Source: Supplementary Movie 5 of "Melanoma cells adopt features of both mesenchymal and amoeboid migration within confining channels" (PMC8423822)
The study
The authors load human melanoma A375-M2 cells into micro-fabricated PDMS channels (8 µm high, 8 µm wide, 100 µm long, PDMS on all four sides), film them, and test how adhesion to the walls and drugs acting on adhesion or the actin network affect how the cells move under 3D confinement.

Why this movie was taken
It is the Arp2/3 inhibition experiment. Arp2/3 is an actin regulator required for lamellipodia. The channel is coated with fibronectin (10 µg/mL) and the cell is treated with CK-666 (100 µM), an Arp2/3 inhibitor. The cell is stained with a far red membrane dye, the only marker; the image appears in inverted grey, so darker means more dye. Single panel, channel running vertically. The printed clock runs from 0 to 196 min over 50 frames, about 4 min apart. No scale bar is seen in the frames supplied; the channel width is nominally 8 µm.

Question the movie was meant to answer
How does a melanoma cell in a fibronectin-coated channel behave when Arp2/3 is inhibited, in the shape of its edges and in its movement, if any?

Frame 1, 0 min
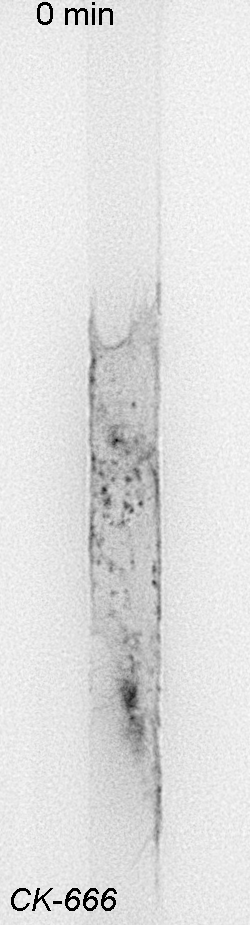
An A375-M2 melanoma cell is stretched along a fibronectin-coated channel that confines it on all four sides. Integrins can grip the fibronectin, linking the walls to actin inside the cell. In adherent migration, Arp2/3 normally nucleates branched actin that pushes out a broad lamellipodium, while myosin II contraction pulls the rear along. CK-666 blocks that branching but should leave formin-built linear actin, contractility and integrin adhesion largely available, so the experiment asks what edges and movement remain without lamellipodia.

The cell already looks well attached: its body spans the channel and, taking the width as 8 µm, extends roughly 60 µm or more. Its upper edge is a concave arc hung between thin points that run forward along both walls, as expected if wall adhesions hold the corners while tension draws the unsupported membrane inward; neither a broad convex sheet nor a bleb is visible. The opposite end tapers along one wall into fine strands, probably retraction fibres or thin protrusions. Membrane-dye puncta in the cell body are probably endocytic vesicles, and a denser cluster near the tapered end may be gathered or folded membrane. Ahead of the concave edge the channel is clear except for a faint thread that continues about 10–14 µm beyond the corner along the tail-side wall, perhaps a filopodium-like process or membrane left on the wall. One frame cannot show which end leads, or whether the cell moves.

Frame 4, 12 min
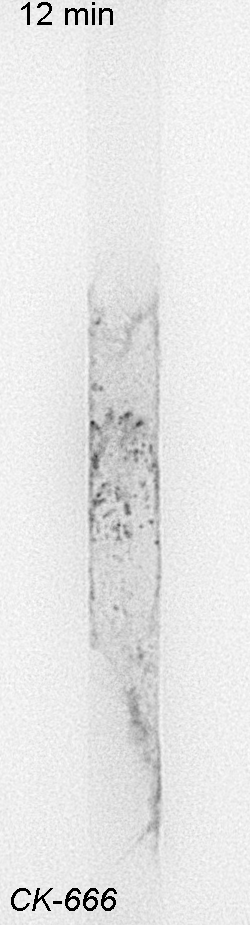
The cell starts to fill the gap at its upper end while the rest stays anchored, so this is a change of edge shape more than migration. The deep concave arc softens by 4 min, then breaks into folds and strands as a faint membrane layer spreads between the wall-attached corners. By 12 min this layer reaches roughly 4–6 µm beyond the arc's original low point, with only faint strands farther out, and the corners themselves have hardly advanced. Formin-built actin may be pushing between existing adhesions, or line tension may have relaxed; incomplete Arp2/3 block or a different focal plane could also contribute.

The opposite end stays attached along one wall, with no sustained retraction, and fine strands splay from its tip at 12 min. Its dense membrane cluster thins by about half, more than the general dimming of the cell, and draws toward that wall, suggesting that folded membrane is being stretched or redistributed. Puncta reshuffle within the same mid-cell region, consistent with vesicle traffic, without carrying the cell body along.

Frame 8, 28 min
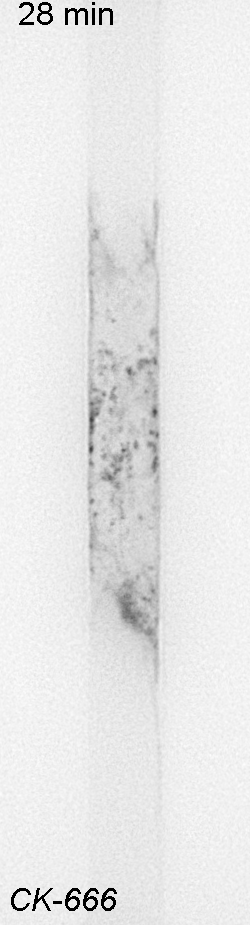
The cell now migrates, with its concave end leading, so lost lamellipodial branching has not stopped adhesive movement. Up to 16 min the tail holds and the wall-attached corners gain only 1–2 µm. The tail begins to slip between 16 and 20 min, drawing up by 4–5 µm, then shortens along its wall by roughly another 14 µm by 28 min, while the corners advance about 8 µm from 20 min. The vesicle-rich body follows, by roughly 7 µm overall, so this is true translocation. Rear adhesions probably gave way under myosin II tension, freeing the body to move forward; the dense membrane compacts at the shrinking rear, consistent with folding of surplus membrane, and a faint thread left along the wall looks like a retraction fibre.

At the front, the pointed corners extend along the fibronectin-coated walls while the middle lags about 8 µm behind. The layer that filled the gap at 12 min was therefore transient. Formin-built actin gripping through integrins could drive the corners, but the dye shows neither actin nor adhesions.

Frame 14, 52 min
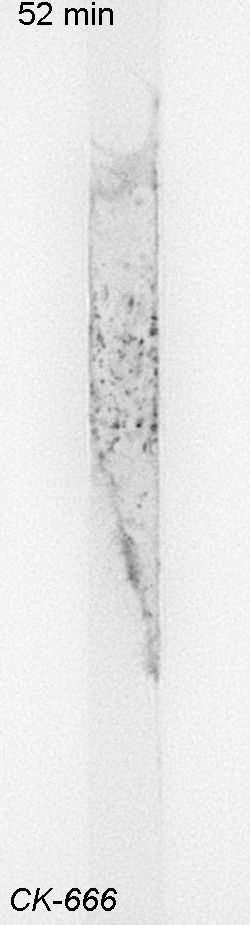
The cell keeps migrating while its tail tip stays anchored, so it is stretching as well as advancing. The leading corner on the tail-side wall gains about 12 µm and the opposite corner about 6 µm, while the tail tip stays within a micron or so of its 28 min position. Vesicle-rich cytoplasm follows the front by roughly 5 µm.

The trailing edge peels forward along the wall opposite the tail by about 12–16 µm, with a marked step after 48 min, leaving a diagonal, nearly straight margin. Dense membrane draws out along it, as expected if contractile tension pulls against the last adhesion.

At the front, folds and faint membrane span the corners from 36 min. The concave edge persists until 48 min, then a membrane sheet fills its base by 52 min and a new arc hangs ahead of it. This suggests repeated corner advance followed by infilling, probably using Arp2/3-independent actin, though residual Arp2/3 activity remains possible.

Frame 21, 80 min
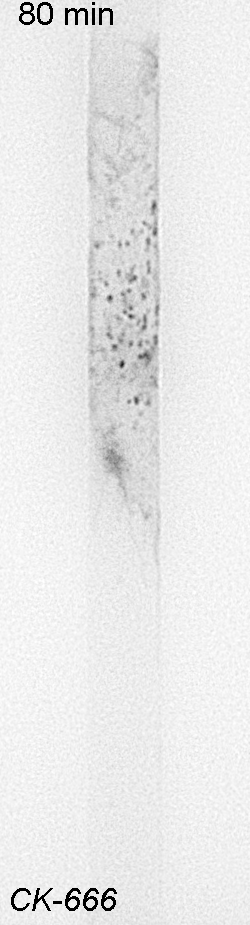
The cell now recoils: its stretched tail lets go and the body shortens from roughly 70 to 55 µm while still migrating. The tail holds until about 60 min, then retracts along its wall by some 14 µm by 72 min and another 4–5 µm by 80 min. Dense membrane moves up and compacts behind it, and a faint thread remains, probably a retraction fibre. Myosin II tension probably outlasted the rear adhesions, as in the earlier release. The vesicle-rich region moves about 10 µm forward, faster than in the stretching phase before it, as expected once the rear stops holding it back.

The front does not simply fill in. By 56–60 min the corner opposite the tail-side wall has slipped back about 6 µm, leaving an oblique edge hung from the tail-side corner, which keeps its hold and gains about 5 µm. The slipped corner then recovers and passes its old position by 72–76 min, trailing folds and strands. Integrin grip probably differs between the walls. No broad convex lamellipodium and no bleb appears, so progress still relies on wall-bound points, though the dye cannot identify their actin.

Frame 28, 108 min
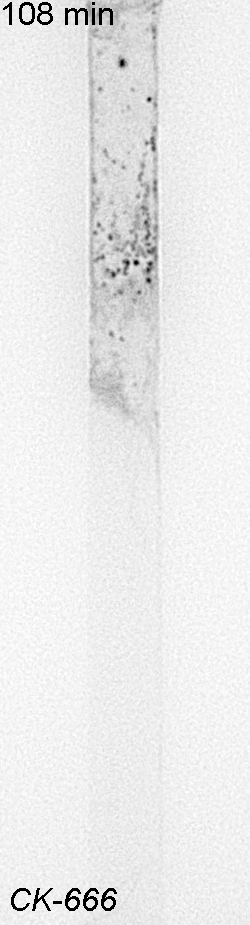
The cell keeps migrating, but its rear now follows almost continuously instead of waiting on a stuck tail. The tail slides forward along its wall by about 12 µm in 28 min, with no hold like the 28–60 min one. The diagonal trailing margin shortens, so its corner near the opposite wall lies only about 3–4 µm ahead of the tail. Rear adhesions are probably turning over faster than before, or bearing less load, under similar myosin II pull. Dense membrane stays at the retreating margin, moving fastest around 96–104 min, and faint threads mark where the cell gripped.

Scattered vesicles gather into a compact mid-cell band by 100–108 min, perhaps by trafficking toward a perinuclear centre. Vesicles are sparse for roughly 10 µm behind the band and also across the width of the cell just ahead of it; the unlabelled nucleus could lie in either zone.

The tail-side leading corner reaches the edge of view by about 88 min and the other a few minutes later. Folds spanning the channel behind them, in place of a clear arc, leave view by about 108 min, so front shape and total cell length can no longer be judged.

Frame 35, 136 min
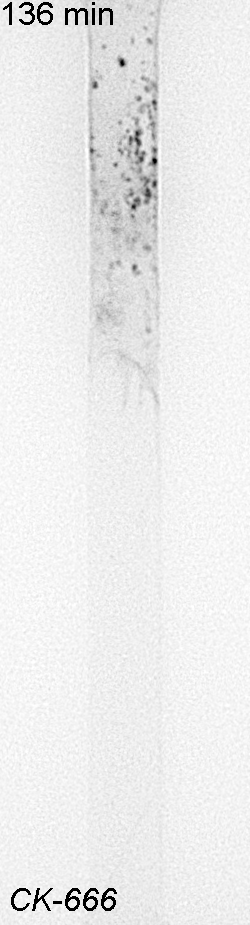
The cell keeps translocating, and its contents now outpace its rear edge. The vesicle-rich region advances about 6–9 µm, while a dark spot farther forward stays put relative to the channel; that spot is probably stuck to a wall. Dense rear membrane also moves forward about 8 µm and fades, but the tail-side end of the rear edge gains only about 2 µm and its other end about 5 µm.

The oblique rear margin becomes nearly transverse by 120 min. From 132 min, a thin arc trails about 4–10 µm behind the dense patch, hung toward the tail-side wall with faint threads behind it, and it barely moves by 136 min. This looks like a thin rear web or retraction fibres on residual adhesions, with myosin II probably pulling the cytoplasm forward.

The vesicle band disperses by 112 min, splits, then collects along the tail-side wall. By 128 min, vesicles border a rounded clear area ahead of them against the opposite wall, which may be the nucleus. The leading edge remains out of view, so its response to CK-666 cannot be judged here.

Far behind, faint thin lines come and go where the channel leaves view, clearest at 132 min, and may be processes of another cell.

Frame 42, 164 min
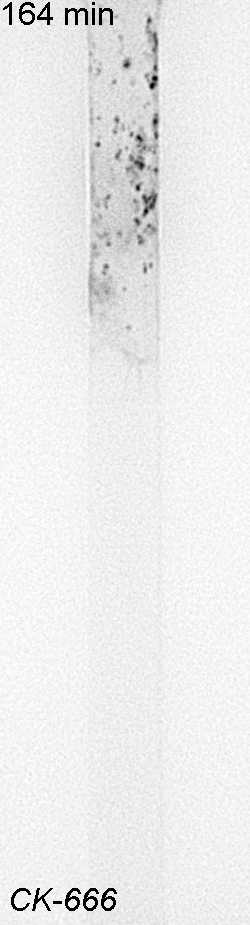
The cell's migration slows almost to a pause, with its rear held and its contents no longer running ahead. The rear arc advances about 4–5 µm at the tail-side wall, some 3 µm of it by 144 min, then creeps; its other end gains only about a micron. Residual adhesions probably resist myosin II pull here, since faint threads still hang behind the arc. Dense membrane creeps forward 2–3 µm overall, with a brief backward shift at 160 min, and gathers against the wall opposite the tail side.

Vesicles keep rearranging without net forward progress: they string out along the tail-side half by 152 min, and some spread rearward by 156–164 min. This looks like intracellular trafficking rather than transport with the cell body. The vesicle-poor area beside the opposite wall persists, supporting its possible identity as the nucleus.

At 144 min a thin, curved process reaches a few microns into the channel from behind, along the tail-side wall, and is gone by 148 min. It probably belongs to another cell probing the channel.

Similar rear holds preceded earlier releases, so this need not mean that CK-666 has stopped the cell. The unseen front could still be advancing and stretching it.

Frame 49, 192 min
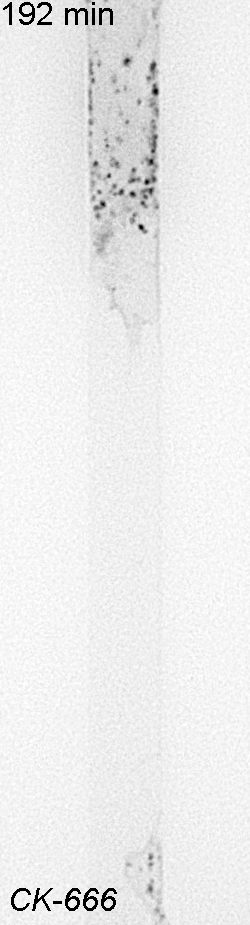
The first cell's rear resumes its advance in two steps, so the rear hold was temporary, but the vesicle-rich body gains only about a micron. The cell behind its vesicles is therefore shortening more than the visible body is travelling. The tail-side wall end gives way between 168 and 172 min, then creeps on, for about 4–5 µm in all. The opposite end peels forward by some 5 µm around 184–188 min, tilting the margin again, and the dense membrane moves up by a similar amount. Adhesions on the two walls probably fail independently under myosin II pull; a cusp and thin threads mark remaining attachments.

Vesicles pack along the tail-side wall by 176 min, then line up behind a large rounded clear area by 184–188 min and loosen into a band by 192 min. That area spans most of the channel and may be the nucleus, with the vesicles behind it.

A second cell enters behind, extending a process along the tail-side wall from 168 min. At 176 min a faint broad sheet spans nearly to the opposite wall, with a concave front between pointed corners; by 180 min it has gone, and the cell narrows and stalls. Its concave edge resembles the first cell's, and it forms no sustained broad lamellipodium, as expected with Arp2/3 blocked.

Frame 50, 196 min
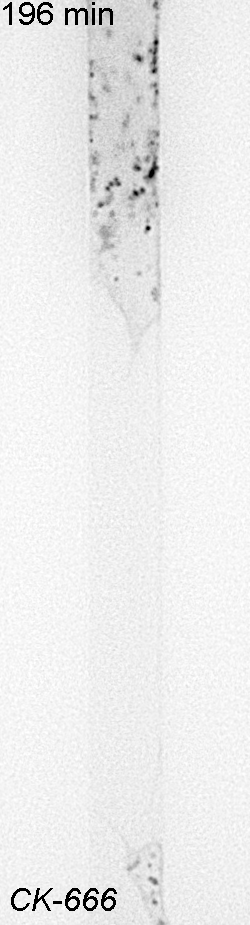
The first cell holds its rear again after the 184–188 min peel, while its membrane pulls taut between the remaining attachments. The ragged margin smooths into arcs that meet at a cusp, which stays in place with a thread trailing behind, as expected if contractile tension loads a residual adhesion.

Vesicles regroup with little net forward movement. Several gather into a dense cluster at the tail-side wall, and others form short chains, probably by trafficking or clustering, though focus could contribute.

The second cell gains no clear ground. Its end stays on the same wall but becomes blunter, with a faint strand reaching toward the opposite wall and no broad lamellipodium.

Overall, the first cell's tail has advanced roughly 55 µm by holding and releasing, and its vesicle-rich body roughly 35–40 µm, nearly all of it by 136 min. The cell therefore migrated under CK-666 with concave, wall-anchored edges, then slowed. Formin-built actin and myosin II are likely drivers, but membrane dye alone cannot test them or confirm complete Arp2/3 block.

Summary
An A375-M2 melanoma cell crawled through a fibronectin-coated channel under CK-666. Adherent migration normally couples actin-driven protrusion and integrin grip at the front to myosin II contraction and adhesion release at the rear. Here the cell began with a concave leading edge hung between wall-attached corners and a tail held along one wall (0 min). Membrane briefly filled the gap (4–12 min), then the tail let go from 16–20 min and the body translocated (to 28 min). The corners advanced while the tail stayed anchored, stretching the cell to about 70 µm by 52–60 min. It then recoiled to about 55 µm by 80 min. The rear followed more smoothly until 108 min, when the front left view. The vesicle-rich body averaged about 0.25–0.3 µm/min to 108 min, kept moving to about 136 min, then gained only about a micron by 196 min, although the rear released again at 168–172 and 184–188 min. In all the body moved roughly 35–40 µm and the initially stretched tail roughly 55 µm. A thin process entered from behind at 144 min, and a second cell followed from 168 min. Integrin grip, formin-built actin and myosin II are probable drivers, but none was labelled.

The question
With Arp2/3 inhibited, the cell migrates, then slows. Its front is concave, with pointed corners running along both walls and no sustained broad, convex lamellipodium (0, 28 min). No blebs appear at either visible end, whereas cells of this line in the companion movies bleb on BSA or under dasatinib, so this looks like adhesion-anchored movement rather than a switch to blebbing. In confined neutrophils, loss of Arp2/3 activity does bring out bleb-based movement [PMC6805013]. The rear tapers or hangs in arcs from residual attachments (0, 164, 196 min) and advances by holding and releasing (28, 108, 164, 196 min). The second cell's concave edge at 176 min is similar. In other work, fibroblasts that lost Arp3 also gained concave edges and filopodia, with little or only moderate loss of random migration speed [PMC7882613].

The movie answers clearly for movement and early front shape, but only partly overall: the front is out of view after about 108 min, so the late slowing could be a real stall or further stretching, and only one cell is followed at length. No matched untreated cell with this dye is available. A companion cell on fibronectin without CK-666 also shows an oblique, pointed, wall-bound edge, with paxillin concentrated at its tip, so such points need not be caused by the drug. The movie cannot show that CK-666 caused these edges, or that Arp2/3 block was complete.

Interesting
First, the two walls let go of the cell at different times, tilting its rear margin (28–80, 168–188 min). Adhesions on each wall may fail independently under contractile load. The timing is clear; the mechanism is a guess. Label paxillin and myosin light chain, or add blebbistatin.

Second, membrane sometimes filled the concave front between the corners (4–12, 52 min), then gave way to a new arc. Spreading Arp3-depleted fibroblasts likewise extend filopodia that serve as tracks for cytoplasm advancing between them [PMC7882613], so the corners may play that part here. Relaxed edge tension or residual Arp2/3 activity could also explain it. I am moderately sure of the infilling, since focus may contribute. Image F-actin and Arp2/3 in three dimensions, with a formin inhibitor and an Arp2/3 knockout.

Third, the second cell entered along the wall where the first cell's tail had been anchored and had left faint threads, after a thin process probed there at 144 min. It may follow deposited membrane or matrix, or simply a wall with more fibronectin. With one pair, chance or the shape of the entrance is likely enough that my confidence is low. Use labelled fibronectin and compare entry into fresh and previously crossed channels.

